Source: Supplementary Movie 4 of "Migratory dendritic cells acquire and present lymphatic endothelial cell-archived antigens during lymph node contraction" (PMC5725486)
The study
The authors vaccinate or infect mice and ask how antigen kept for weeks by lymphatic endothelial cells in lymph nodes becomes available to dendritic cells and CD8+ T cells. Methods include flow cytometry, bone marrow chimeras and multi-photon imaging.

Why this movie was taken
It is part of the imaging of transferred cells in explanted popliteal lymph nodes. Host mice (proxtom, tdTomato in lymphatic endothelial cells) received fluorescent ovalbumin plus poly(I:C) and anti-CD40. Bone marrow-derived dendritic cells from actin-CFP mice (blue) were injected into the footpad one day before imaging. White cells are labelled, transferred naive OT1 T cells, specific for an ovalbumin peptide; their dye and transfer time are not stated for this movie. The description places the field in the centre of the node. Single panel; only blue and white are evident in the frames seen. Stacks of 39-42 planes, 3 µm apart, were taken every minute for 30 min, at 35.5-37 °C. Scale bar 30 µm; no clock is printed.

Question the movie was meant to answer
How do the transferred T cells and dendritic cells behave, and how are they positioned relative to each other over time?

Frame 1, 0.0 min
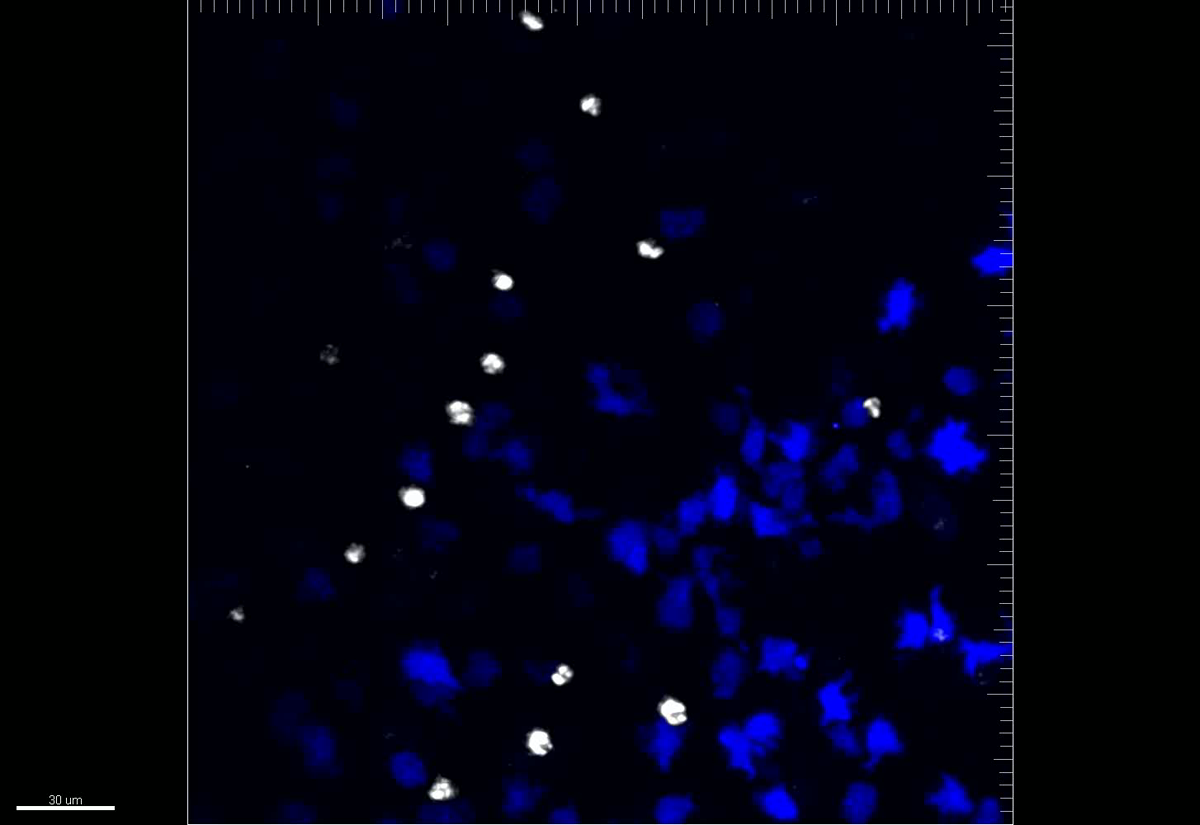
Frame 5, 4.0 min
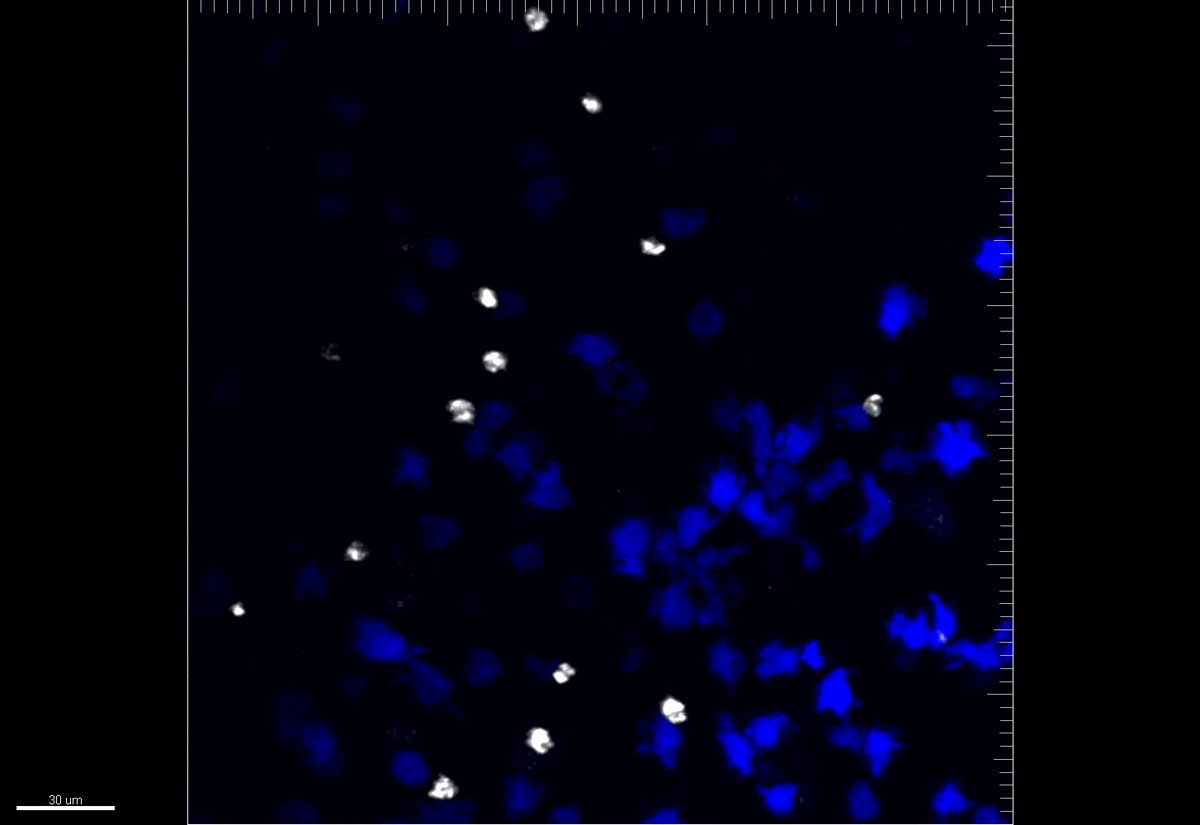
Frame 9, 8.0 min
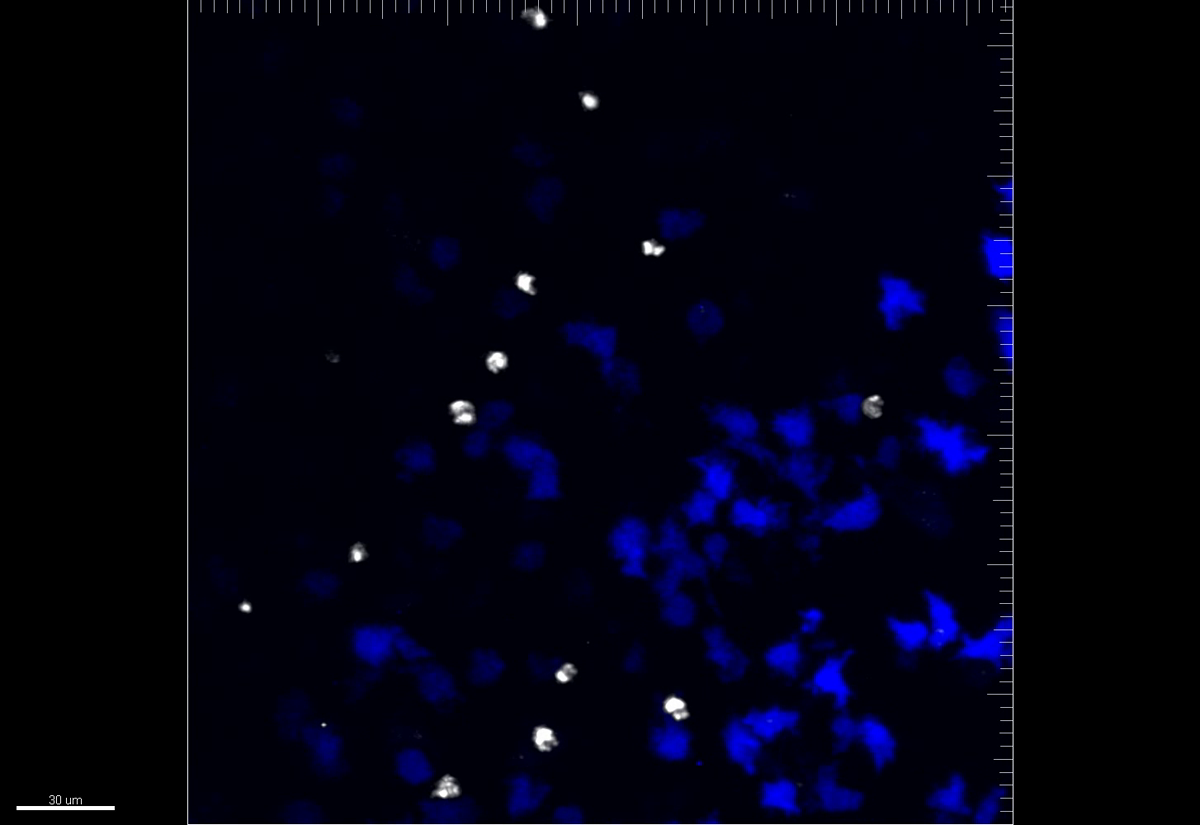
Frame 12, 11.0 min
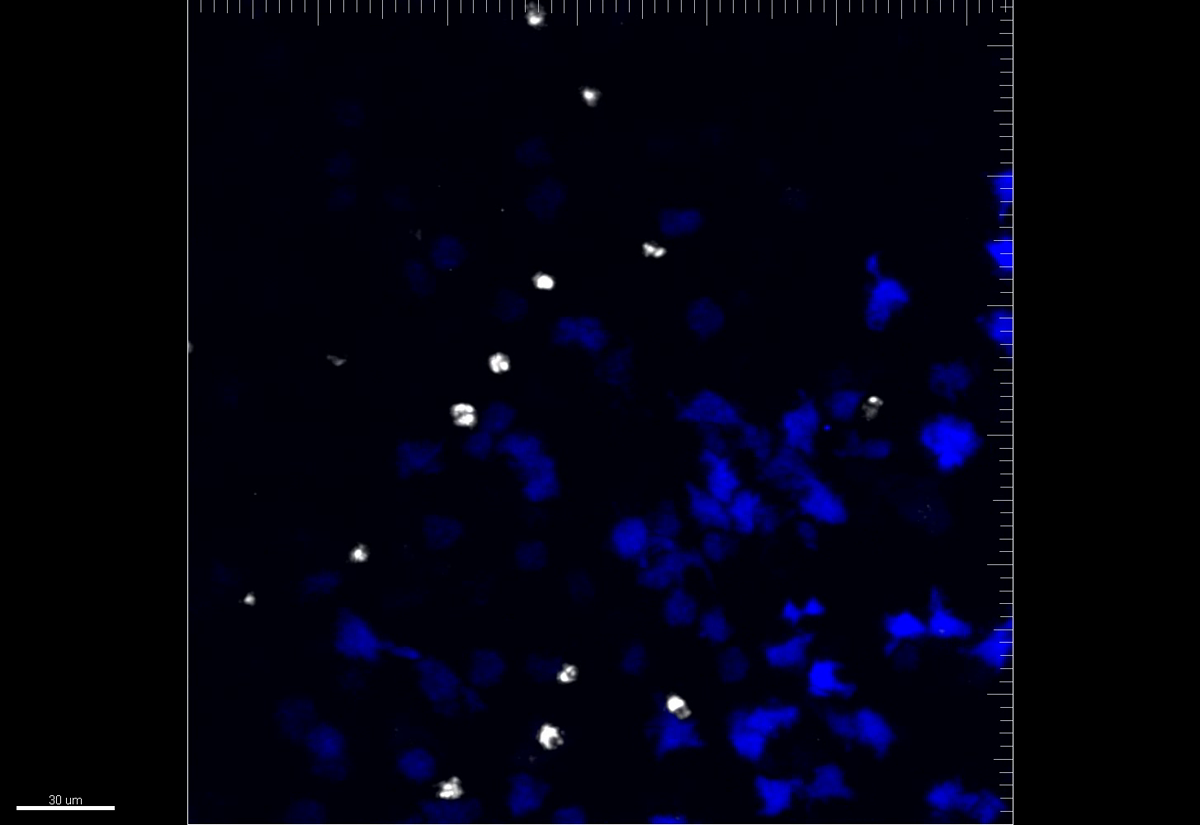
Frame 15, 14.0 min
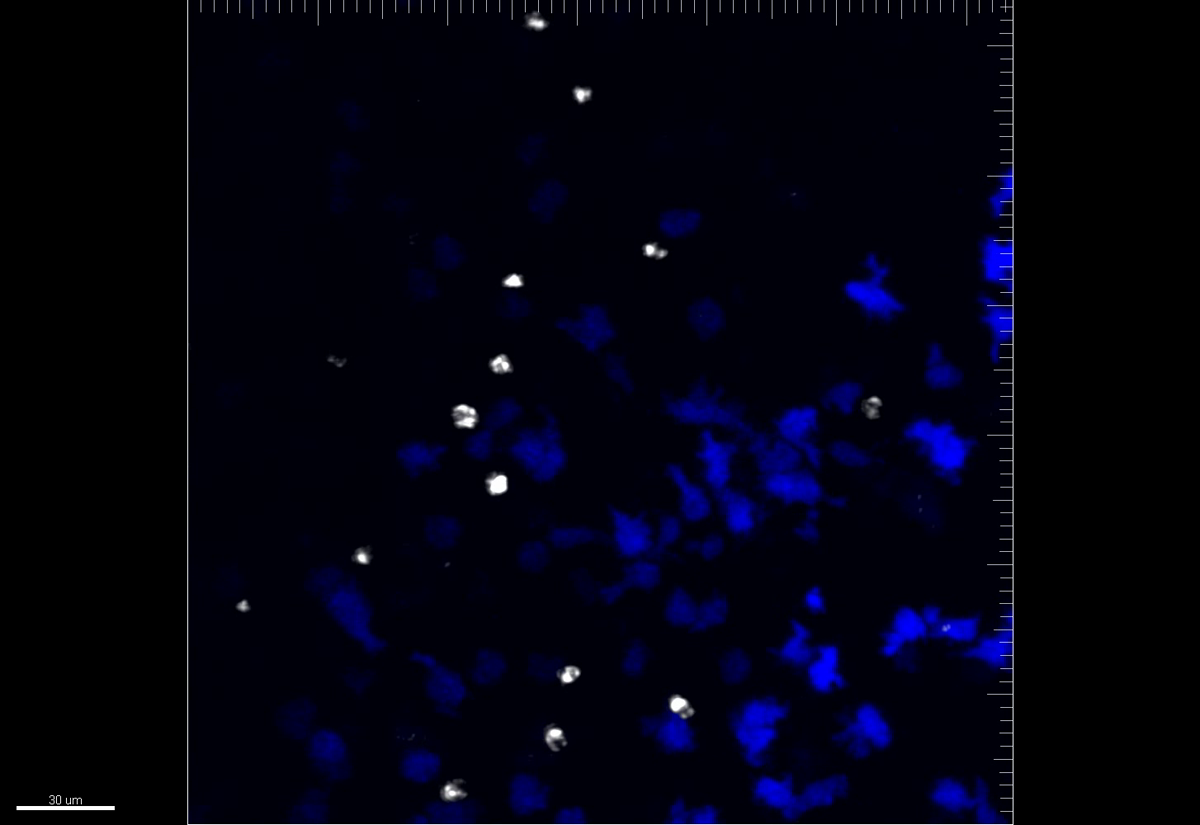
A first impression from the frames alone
Crawling OT1 cells make U-turns and run back along or close to their own earlier paths. Seen: the cell that broke loose ran about 15 µm toward the cluster between 6 and 11 min. It then reversed, and at 15 min it was almost exactly where it had been at 4–6 min before carrying on past that point. The bright newcomer left its entry point at 14 min, turned back at about 23 min, and at 30 min lay roughly 13 µm from where it first appeared, after a path of order 100 µm. A dim cell crept in from the outer edge until about 25 min and then appears to retreat the same way; its faintness makes this one less certain. Known: naive T cells follow fibroblastic reticular fibres, and their long-term paths resemble a random walk. Inference: such reversals could mean confinement to short shared tracks, attraction back to a local source of antigen or chemokine, or dead ends at a boundary. The notes describe single steps but not this return. With three cells, chance reversal remains possible.

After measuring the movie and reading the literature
Roaming T cells sometimes double back
In this half-hour film of a mouse lymph node, three of the four crawling T cells that could be followed for 14 minutes or more turn round and head back, two of them almost on their own path and one beside it, but a simulated wanderer that turns round comes back just as close.

What would settle the cause cannot be tested here: there is no depth, no stromal label and no polyclonal or antigen-free control, and none of the other three movies contains T cells. The retracing test that could be run came out against a special mechanism.

Most labelled OT1 cells barely move: about 12 of some 19 stay within about 7 µm for 30 min. Of the four crawling cells followed for at least 14 frames, three turn back and one does not; two brief tracks do not either. So the first reader's observation holds for three of four, in projection.

The breakaway cell moves about 15 µm toward the DC cluster, almost stops at frames 12-13, then runs back at up to about 8 µm/min, at first 0.3-2.7 µm from its outbound line. At 15 min it is 2-3 µm from where it was at 4-6 min. The dim edge cell advances until 26 min and retreats within about 2 µm of its inward line. The newcomer reaches 36 µm from entry, turns by 179° and finishes about 12.5 µm from entry after 105 µm, mostly beside its earlier path rather than on it. Drift is slow and one-directional.

Is this more than wandering? I simulated persistent random walks with the cells' own speeds, projected to a plane. Once such a walker makes a U-turn, its return leg typically runs 1-1.5 µm from its outbound path for tracks like the breakaway's and the dim cell's, as observed; the newcomer does worse than typical. Retracing therefore needs no shared track. Three U-turns in four tracks has chance 8-18 % for moderately persistent walks but 0.8 % for straight ones, and other revisit scores are also low (0.5-6 %), though chosen after the fact. An excess of turning is possible but not shown.

Return to antigen-bearing DCs fits two cells at most: DCs are within about 10 µm of the newcomer all along, the dim cell turns some 50 µm from any visible DC, and the breakaway does not stay.

The paper uses the movie only to say that OT1 cells meet DCs in the T-cell region; Fig. 2 and Supplementary Fig. 4 show no T cell tracks. Correlated random walks with hotspots, and sharper turning at low speed, are already published. My conclusion: real turns in three cells, most likely ordinary wandering, cause untested.

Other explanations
(a) Stromal guidance (reticular fibre or gap used both ways), about 12 %. For: 2 of 3 cells retrace within about 2-3 µm at first. Against: simulated walkers without any track do so equally well after a U-turn; 1 of 3 returns by another lane; no stroma is labelled.
(b) Antigen- or chemokine-driven return to a DC or T cell-DC site, about 10 %. For: the host holds archived ovalbumin; the breakaway starts close to a dim DC and passes back by it; the newcomer turns about 10 µm from one stationary OT1 cell and ends about 10.6 µm from another. Against: the newcomer's centre is 3-10 µm from a DC all along, so DC proximity does not discriminate; the dim cell turns about 50 µm from any DC above threshold; the breakaway leaves again at once. Compatible with at most 2 of 3 cells.
(c) Dead end or boundary, about 5 %. None visible; untested.
(d) Drift or tracking error as the source of the turns, about 3 %. Drift is slow and one-directional, and stationary neighbours do not reverse. Weak points: the newcomer touches a stationary cell in frame 24, and the upper edge entrant meets the breakaway at frames 27-28, after the breakaway's turn.
Separate from these, projection: outbound and return legs may lie at different depths, so 'retrace' means in x-y only. The newcomer appears abruptly at frame 15, which suggests entry through the top or bottom of the stack. Not excludable.

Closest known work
Nearest: PMC4798282 (opened). Naive T cells in lymph nodes perform correlated random walks and visit certain 20 µm 'hotspots' more often than a null model; DCs, HEVs or FRCs are offered as causes, including repeated contact with the same DC. Same: local revisiting. Differs: large track sets, no antigen, population hotspots rather than one cell doubling back.
PMC10672806 (opened): near-180° 'back and forth' turning peaks in lung, not in lymph node naive T cells; sharp turns go with low speed. Same: reversals and pausing. Differs: population data without this antigen; isolated reversals are compatible with it.
PMC5647329 (search result only): intermittent confined and straight T cell migration in inflamed lung.
PMC4334969 (keyword read without a match; abstract): heterogeneous CD8 T cell migration in the node.
PMC4865483 (opened): review; apparently random movement on a branched stromal network.
PMC10243635 (opened): random walks on the conduit network; nothing on reversals found.
Left as new: only that three OT1 cells in an antigen-archiving node with transferred DCs double back; no new behaviour is shown.

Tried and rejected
Drift as the cause: rejected. Repeated or spliced frames: none. DC distance as a predictor of turning: uninformative for the newcomer, contrary for the dim cell. Retracing as evidence of a shared track: not supported; after a U-turn simulated walkers retrace as closely. The U-turn detector finds the turns seen by eye (frames 12, 25, 25-27) and none in the fourth mover or the short tracks. Newcomer as the bright cell that vanished at frame 4 about 22 µm away: possible (similar brightness, abrupt loss and gain) but untestable. Revisit simulations: unremarkable for the breakaway, low for the newcomer and dim cell, post hoc. Movies 1-3 as controls: no T cells. Searches for path retracing by T cells in lymph nodes gave no direct report.

